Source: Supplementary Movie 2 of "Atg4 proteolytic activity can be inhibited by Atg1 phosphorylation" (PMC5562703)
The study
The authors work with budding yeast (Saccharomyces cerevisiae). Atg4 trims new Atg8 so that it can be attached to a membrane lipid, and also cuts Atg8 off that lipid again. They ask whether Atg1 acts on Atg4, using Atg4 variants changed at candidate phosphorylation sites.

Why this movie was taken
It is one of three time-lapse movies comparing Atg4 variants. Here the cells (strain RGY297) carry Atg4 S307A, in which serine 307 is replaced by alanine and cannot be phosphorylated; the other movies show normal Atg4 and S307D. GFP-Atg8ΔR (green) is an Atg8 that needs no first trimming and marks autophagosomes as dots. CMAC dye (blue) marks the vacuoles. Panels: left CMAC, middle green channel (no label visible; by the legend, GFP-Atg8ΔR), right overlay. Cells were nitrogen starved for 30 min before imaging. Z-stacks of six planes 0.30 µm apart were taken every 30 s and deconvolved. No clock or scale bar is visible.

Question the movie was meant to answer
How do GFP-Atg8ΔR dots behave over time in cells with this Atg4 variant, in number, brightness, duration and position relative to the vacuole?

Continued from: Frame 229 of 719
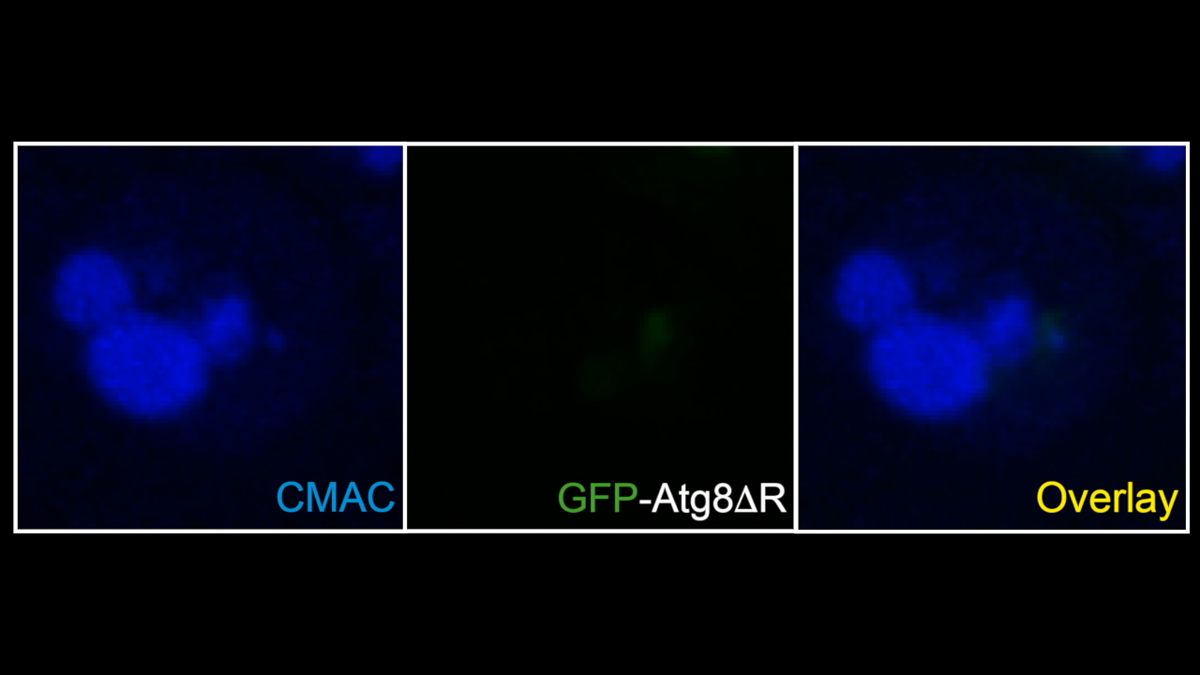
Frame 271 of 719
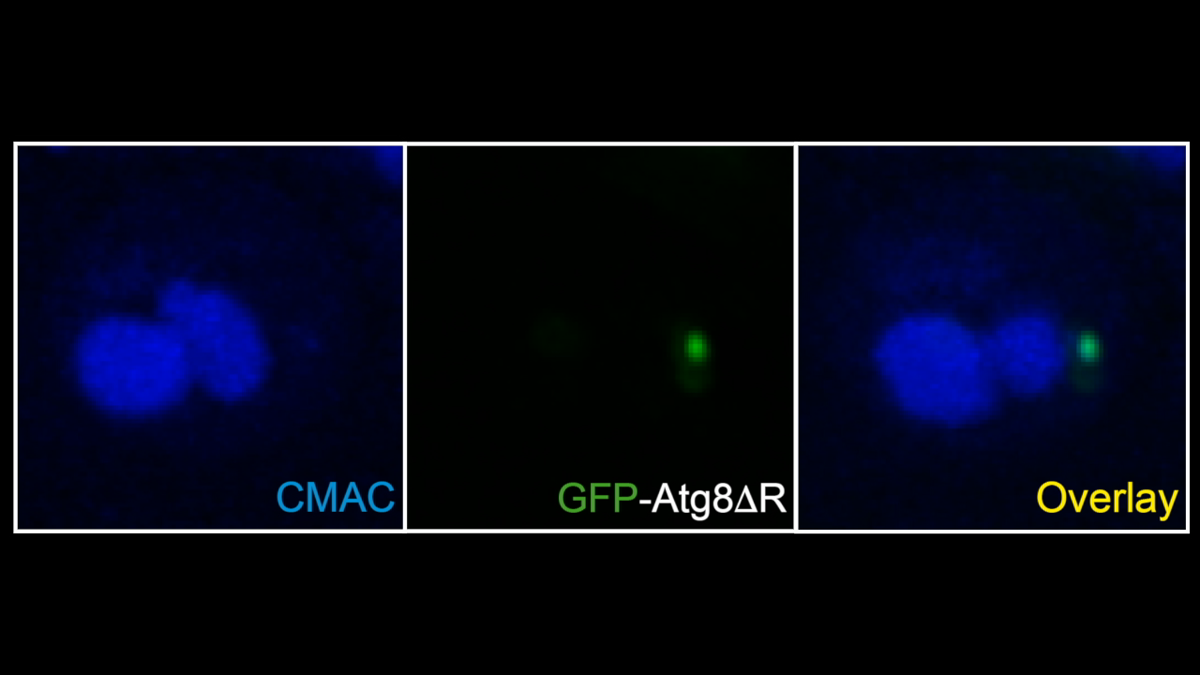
The Atg4 S307A cell again has a compact, intense GFP-Atg8ΔR dot just beyond the side lobe of the vacuole. The remnant stayed at much the same low brightness, then the dot returned about fivefold brighter within one image interval and brightened a little more. This weakens my reading of the earlier drop as Atg8 release: the same structure may have moved back into the imaged depth, especially as one vacuole lobe faded while another became larger and clearer. In other yeast studies, one assembly site can make successive autophagosomes, so a new round of Atg8 recruitment is possible, but the sudden return makes it less likely.

A faint loop now extends from the dot's base, resembling the earlier dot-and-loop arrangement and probably an autophagosomal membrane outside the main vacuole. The dot overlaps CMAC signal in the overlay, near the former speck, but contact with a small vacuolar compartment is unproven. The weak disc has moved from the edge of the largest lobe to overlap it. Its unchanged size and nearly unchanged brightness suggest the same Atg8-coated vesicle; fusion or overlap in depth could explain its new position.

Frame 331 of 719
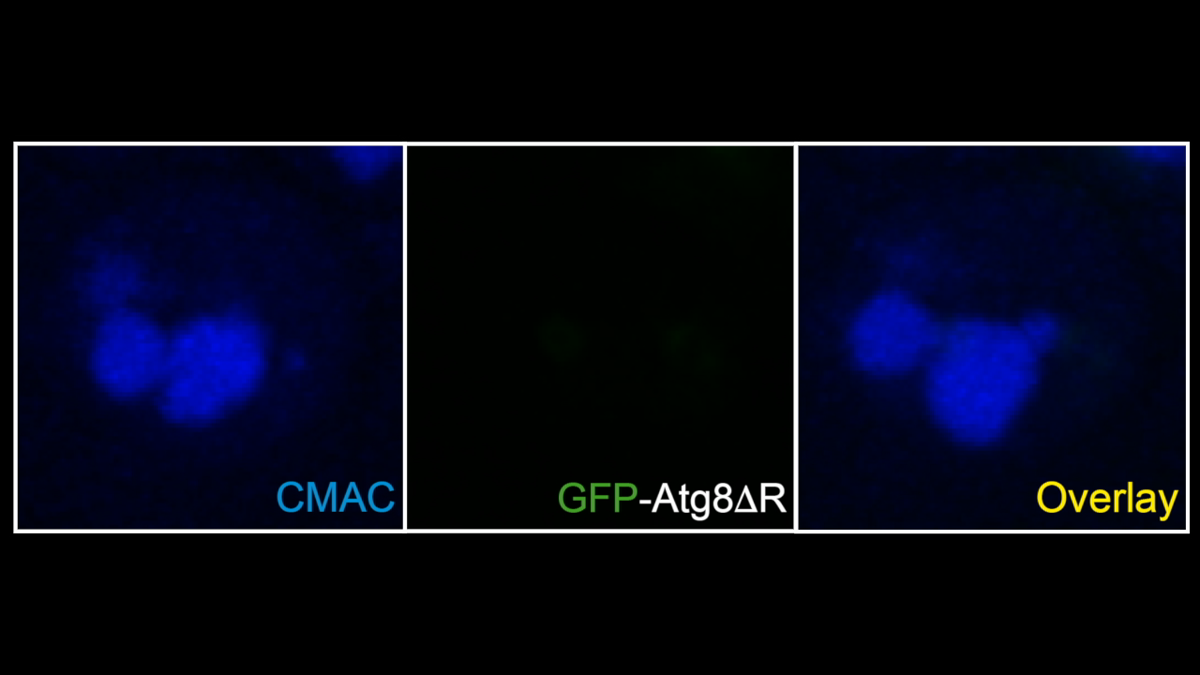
The Atg4 S307A cell has lost its concentrated Atg8 pool again, this time by a steady decline rather than all at once. Over four successive images, about two minutes if each is one acquisition, the GFP-Atg8ΔR dot lost a third to two-thirds of its peak brightness at each step. Its faint partner remained below it at first; then the dot softened into a diffuse spot and finally left only barely visible haze. Atg4 cutting Atg8 off a maturing autophagosome could produce this sequence. The weak disc near the other vacuole lobe stays nearly as bright, so general bleaching is a poor explanation.

Movement in depth remains a serious alternative: an earlier loss reversed, and the vacuole is again rearranging as the dot fades. Its lobes overlap and separate, with a dim lobe appearing on the far side. The CMAC-positive speck still overlapped the weakening dot, favouring Atg8 loss over shared defocus, but in the latest overlay it can no longer be identified securely. A small bulge on the nearby lobe could be that speck or a rotated lobe. No GFP signal is seen entering the vacuole, so delivery is not shown.

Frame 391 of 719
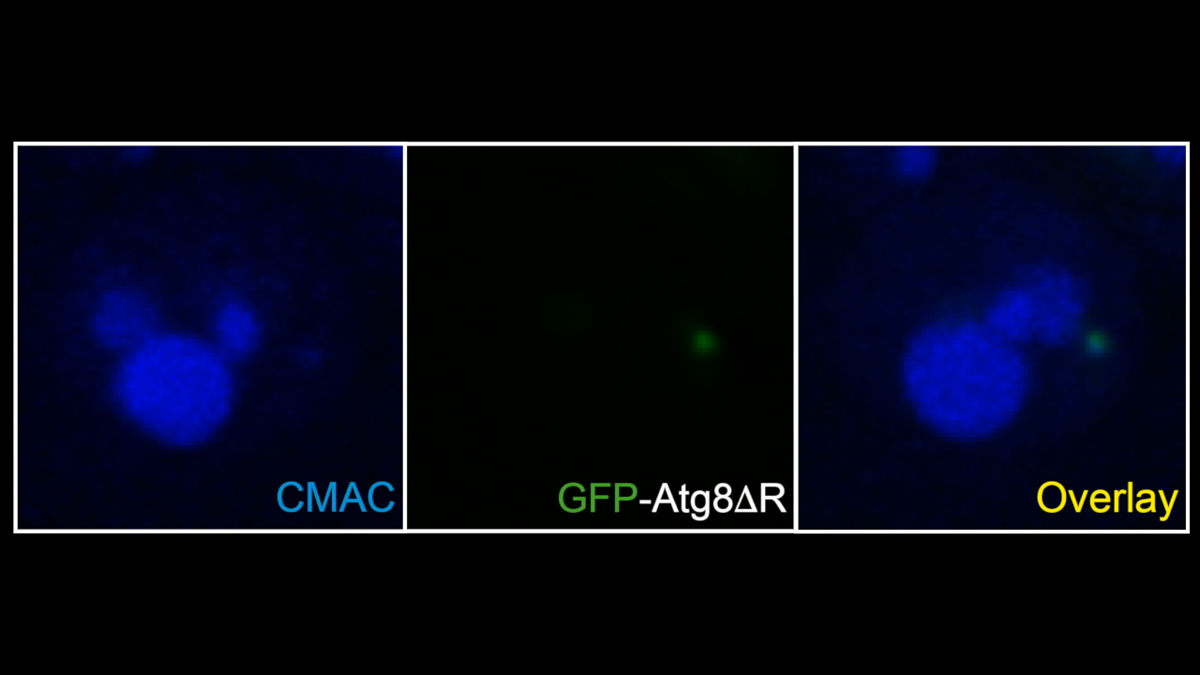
The Atg4 S307A cell regains a concentrated Atg8 pool for the second time. GFP-Atg8ΔR stayed barely visible, then returned abruptly as a slightly elongated dot, brightened with a faint partner at its base, and is now compact and a little dimmer. The CMAC-positive speck reappeared with the dot. This weakens my earlier use of the speck to favour Atg8 loss: both structures probably moved out of the imaged depth and back. A new round of Atg8 recruitment remains possible, so these gaps should not be counted as separate autophagosome lifetimes. The speck then weakened while Atg8 stayed bright, so their signals are not strictly coupled.

The dot returned clear of the main vacuole lobes, which argues against Atg8 already delivered inside them. In the latest overlay, one side lobe has gone from view and two overlapping lobes now lie close to the dot, consistent with rotation of the cluster; fusion with the autophagosomal structure is not shown. The weak Atg8 disc between the lobes persists.

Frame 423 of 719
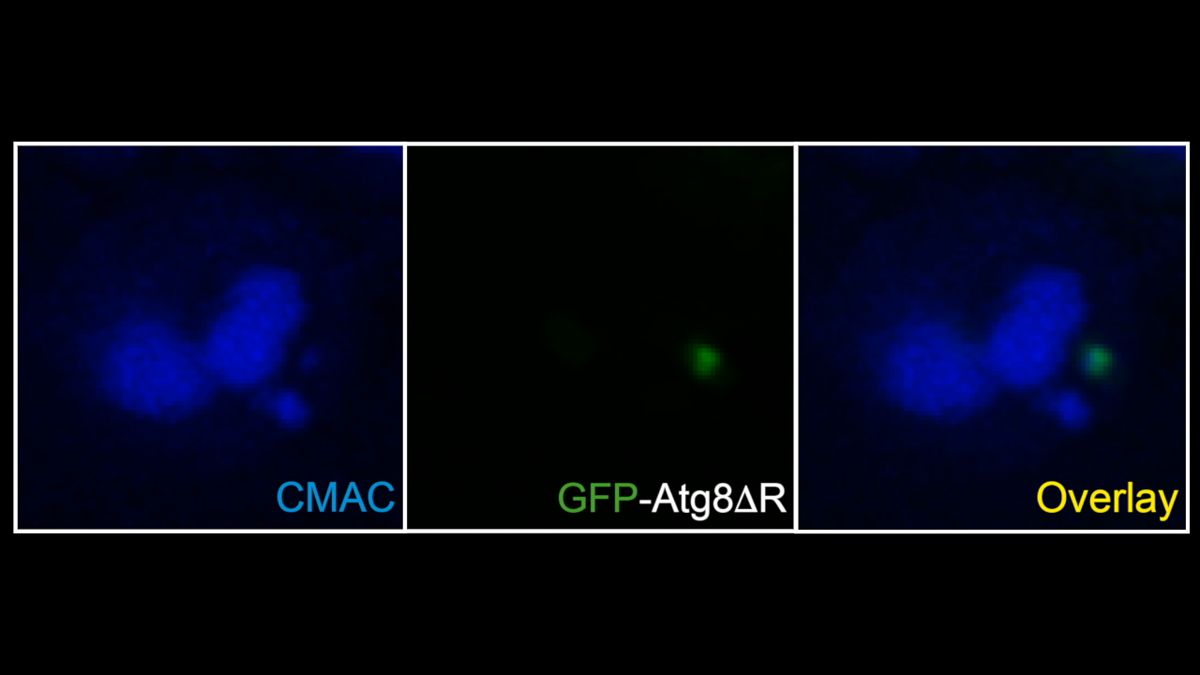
The Atg4 S307A cell holds its Atg8 on one compact structure throughout this interval, with no sign of stripping. The GFP-Atg8ΔR dot lengthened for a time, then became rounder, broader and somewhat brighter. This could mean more Atg8 was recruited, or that the structure turned or moved nearer the centre of focus. No loop or cup is clear beside it now, so membrane growth is not shown.

The vacuole kept its arrangement, then changed abruptly: the largest lobe dimmed and blurred, the two overlapping lobes became one smooth elongated body, and a small lobe appeared near the dot. A neighbouring cell's vacuole vanished at the same time, so a shared focus shift probably explains much of this, and lobe fusion remains unproven.

The CMAC-positive speck still overlaps the dot, while the main lobes stay separate from it. That favours an assembly site or autophagosome associated with a small vacuolar compartment, though overlap in depth is possible. The weak Atg8 disc is barely visible beside the dimmed lobe.

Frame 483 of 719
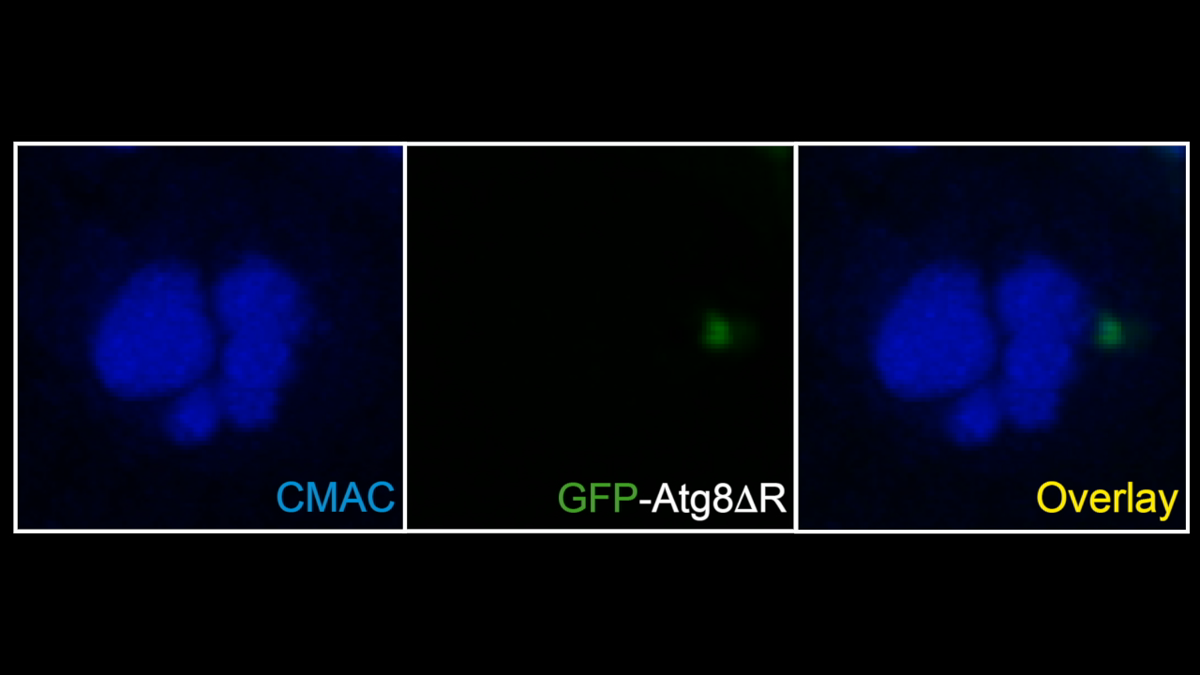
The Atg4 S307A cell keeps its main Atg8 structure intact through close contact with the vacuole, without visible delivery. The GFP-Atg8ΔR dot tightened, came up against the neighbouring lobes, touched the edge of one, then stood clear again with a similar total signal. An autophagosome fusing with the vacuole would be expected to lose this separate dot, so the contact was probably tethering, passing contact or overlap in depth. Weak Atg8 haze now trails from the side facing away from the vacuole, perhaps membrane seen at a new angle.

The weak Atg8 disc faded out in place over three successive images, about a minute and a half, while the dot lost little signal and the largest lobe became sharper and broader. Bleaching or defocus of that lobe therefore does not explain the loss. Atg8 release from a finished vesicle, breakdown of an autophagic body or movement of the vesicle in depth could.

The lobes rearranged into one large body beside a stacked chain, with small lobes coming and going. Rotation is likely, though fusion could contribute to the enlargement. The CMAC-positive speck is no longer distinct, but CMAC signal still seems to overlap the dot.

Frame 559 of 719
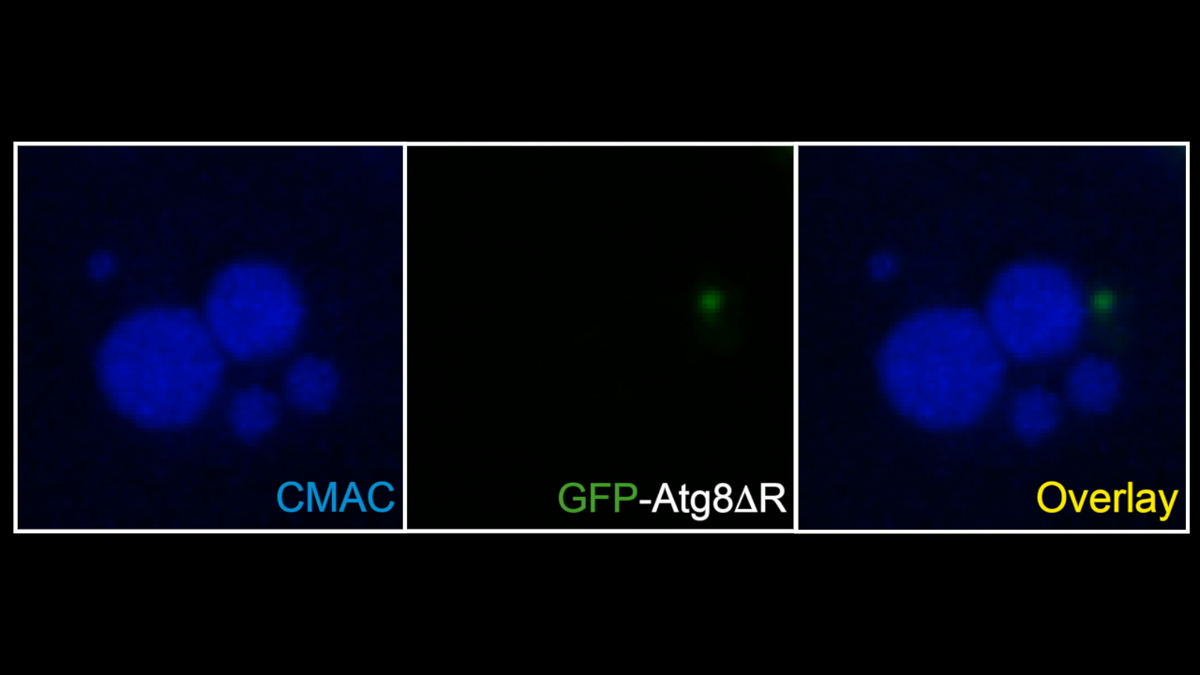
The Atg4 S307A cell's Atg8 structure resolves into two parts and then appears as one smaller dot, so some Atg8 may now be leaving it. The GFP-Atg8ΔR dot first appeared as two touching puncta with haze trailing from one. These merged in view, separated again as they overlapped the edge of the neighbouring vacuole lobe, and were then replaced by a single smaller dot just outside that lobe. The dot was nearly as bright at its centre, but the total signal was about a quarter lower. This could be an assembly site beside an autophagosome that has lost its Atg8 or been delivered. The repeated change between one and two puncta also fits one curved membrane turning, or two membranes passing over each other. No GFP signal appears inside the lobe, and faint haze remains at the dot's base, so neither release nor fusion is shown.

The stacked vacuole chain became one larger, rounded lobe and a separate small one. The middle lobe probably fused with its neighbour, which would explain the rounding and apparent enlargement, although it could have rotated behind. CMAC overlap with the dot is now weak, so its proposed small vacuolar compartment is less convincing.

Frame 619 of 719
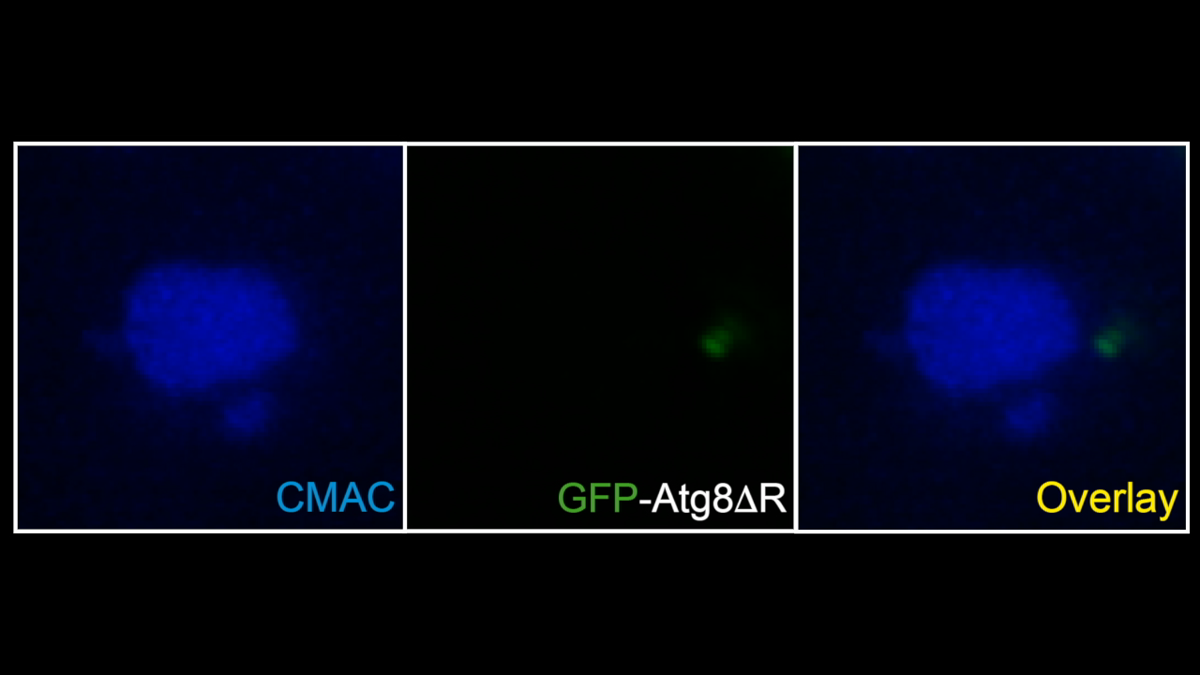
The Atg4 S307A cell keeps its Atg8 structure through another close approach to the vacuole, again without visible delivery. The GFP-Atg8ΔR dot lengthened, dimmed as it overlapped the edge of the adjoining lobe, then stood clear again, now broader and slightly irregular, with haze extending away from the vacuole. The renewed breadth and haze weaken my suggestion that shrinkage to one small dot meant Atg8 was leaving; a curved membrane changing orientation is now at least as likely. The repeated contact and separation fit loose tethering or a passing overlap in depth, and no GFP signal is left behind inside the lobe.

The two largest vacuole lobes pressed together until the boundary between them disappeared, leaving one broad body with a slightly uneven outline. Starved yeast often fuse their vacuoles, so fusion is plausible, but the body has not rounded up and its edges are blurred, so overlapping lobes are not excluded. The two small lobes nearby were reduced to one, now dim, by fusion, rotation or loss of focus.

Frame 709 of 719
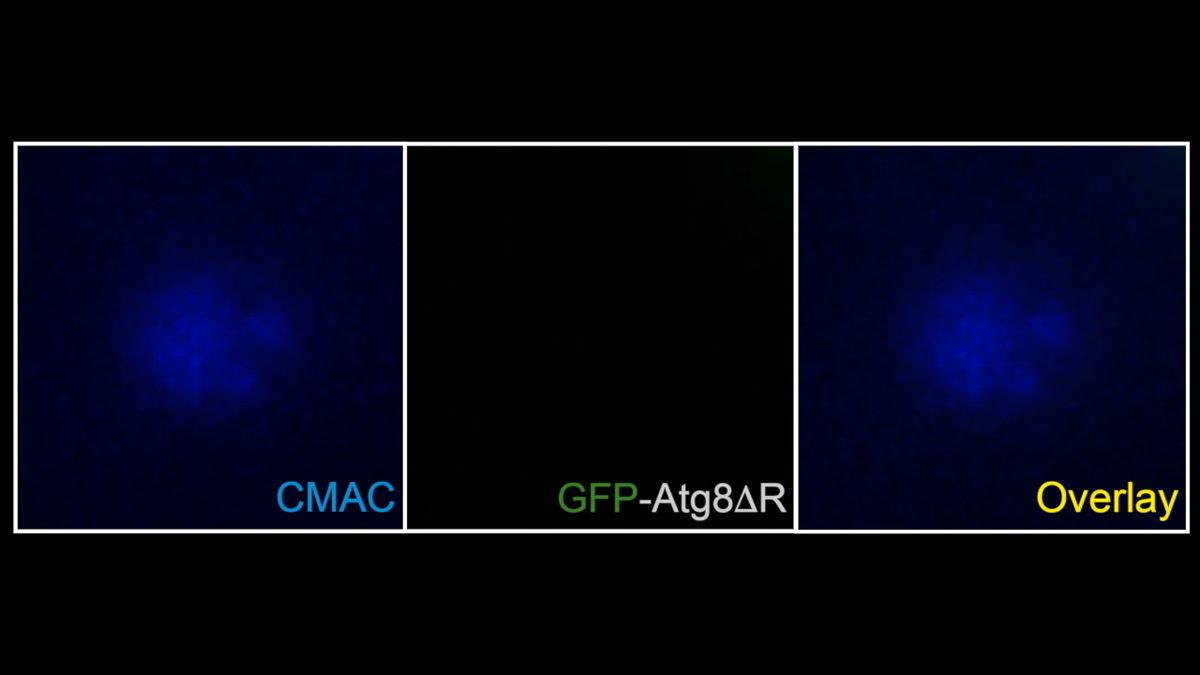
The Atg4 S307A cell ends with no visible Atg8 structure, but this loss cannot be taken as Atg8 release. The GFP-Atg8ΔR dot first became small and round while still clear of the vacuole, then spread into dim haze and vanished, staying absent afterwards. The vacuole's outline was already softer than earlier when the dot dimmed, and it then blurred and faded further. That makes movement out of the imaged depth the better explanation, especially as two earlier losses reversed. Atg4-driven release remains possible. Faint GFP at the edge of a neighbouring cell makes bleaching alone unlikely. No GFP appears in the vacuole, so delivery is still not shown.

The broad vacuole body separated into two lobes, which makes overlap more likely than the fusion I favoured, though fission is possible.

Overall, this cell held Atg8 on a structure beside the vacuole for long periods, with no clear premature stripping. Whether serine 307 matters needs comparison with normal Atg4 and S307D.

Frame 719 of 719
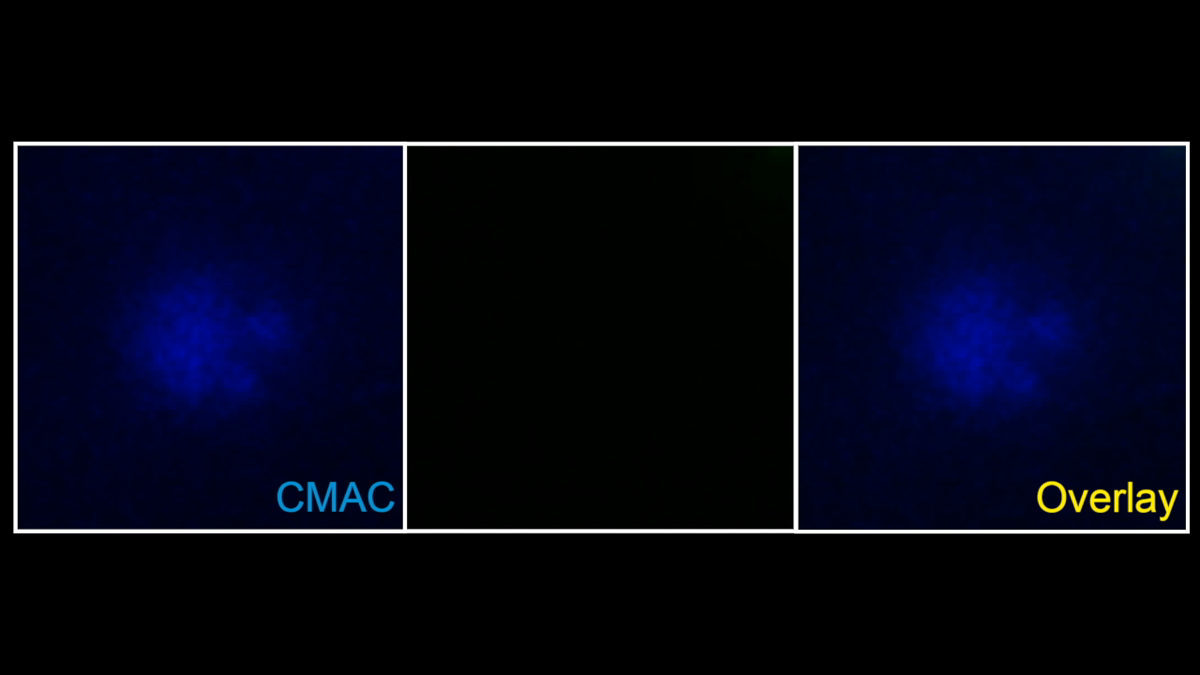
The Atg4 S307A cell shows no further change. GFP-Atg8ΔR stays absent, and the CMAC-marked vacuole keeps the same blurred body with two small projections, matching so exactly that this is the same image held to the end. The continued absence therefore adds no evidence that Atg8 has been released for good, and a later return, like the two earlier ones, cannot be excluded.

The very faint GFP from a neighbouring cell remains unchanged. With the vacuole itself this blurred, the cell has probably left the imaged depth, and that remains at least as good an explanation for the lost dot as Atg4 cutting Atg8 from its lipid. My overall conclusion stands: Atg8 persisted beside the vacuole for long periods, but no dot lifetime or delivery can be securely read from this cell.

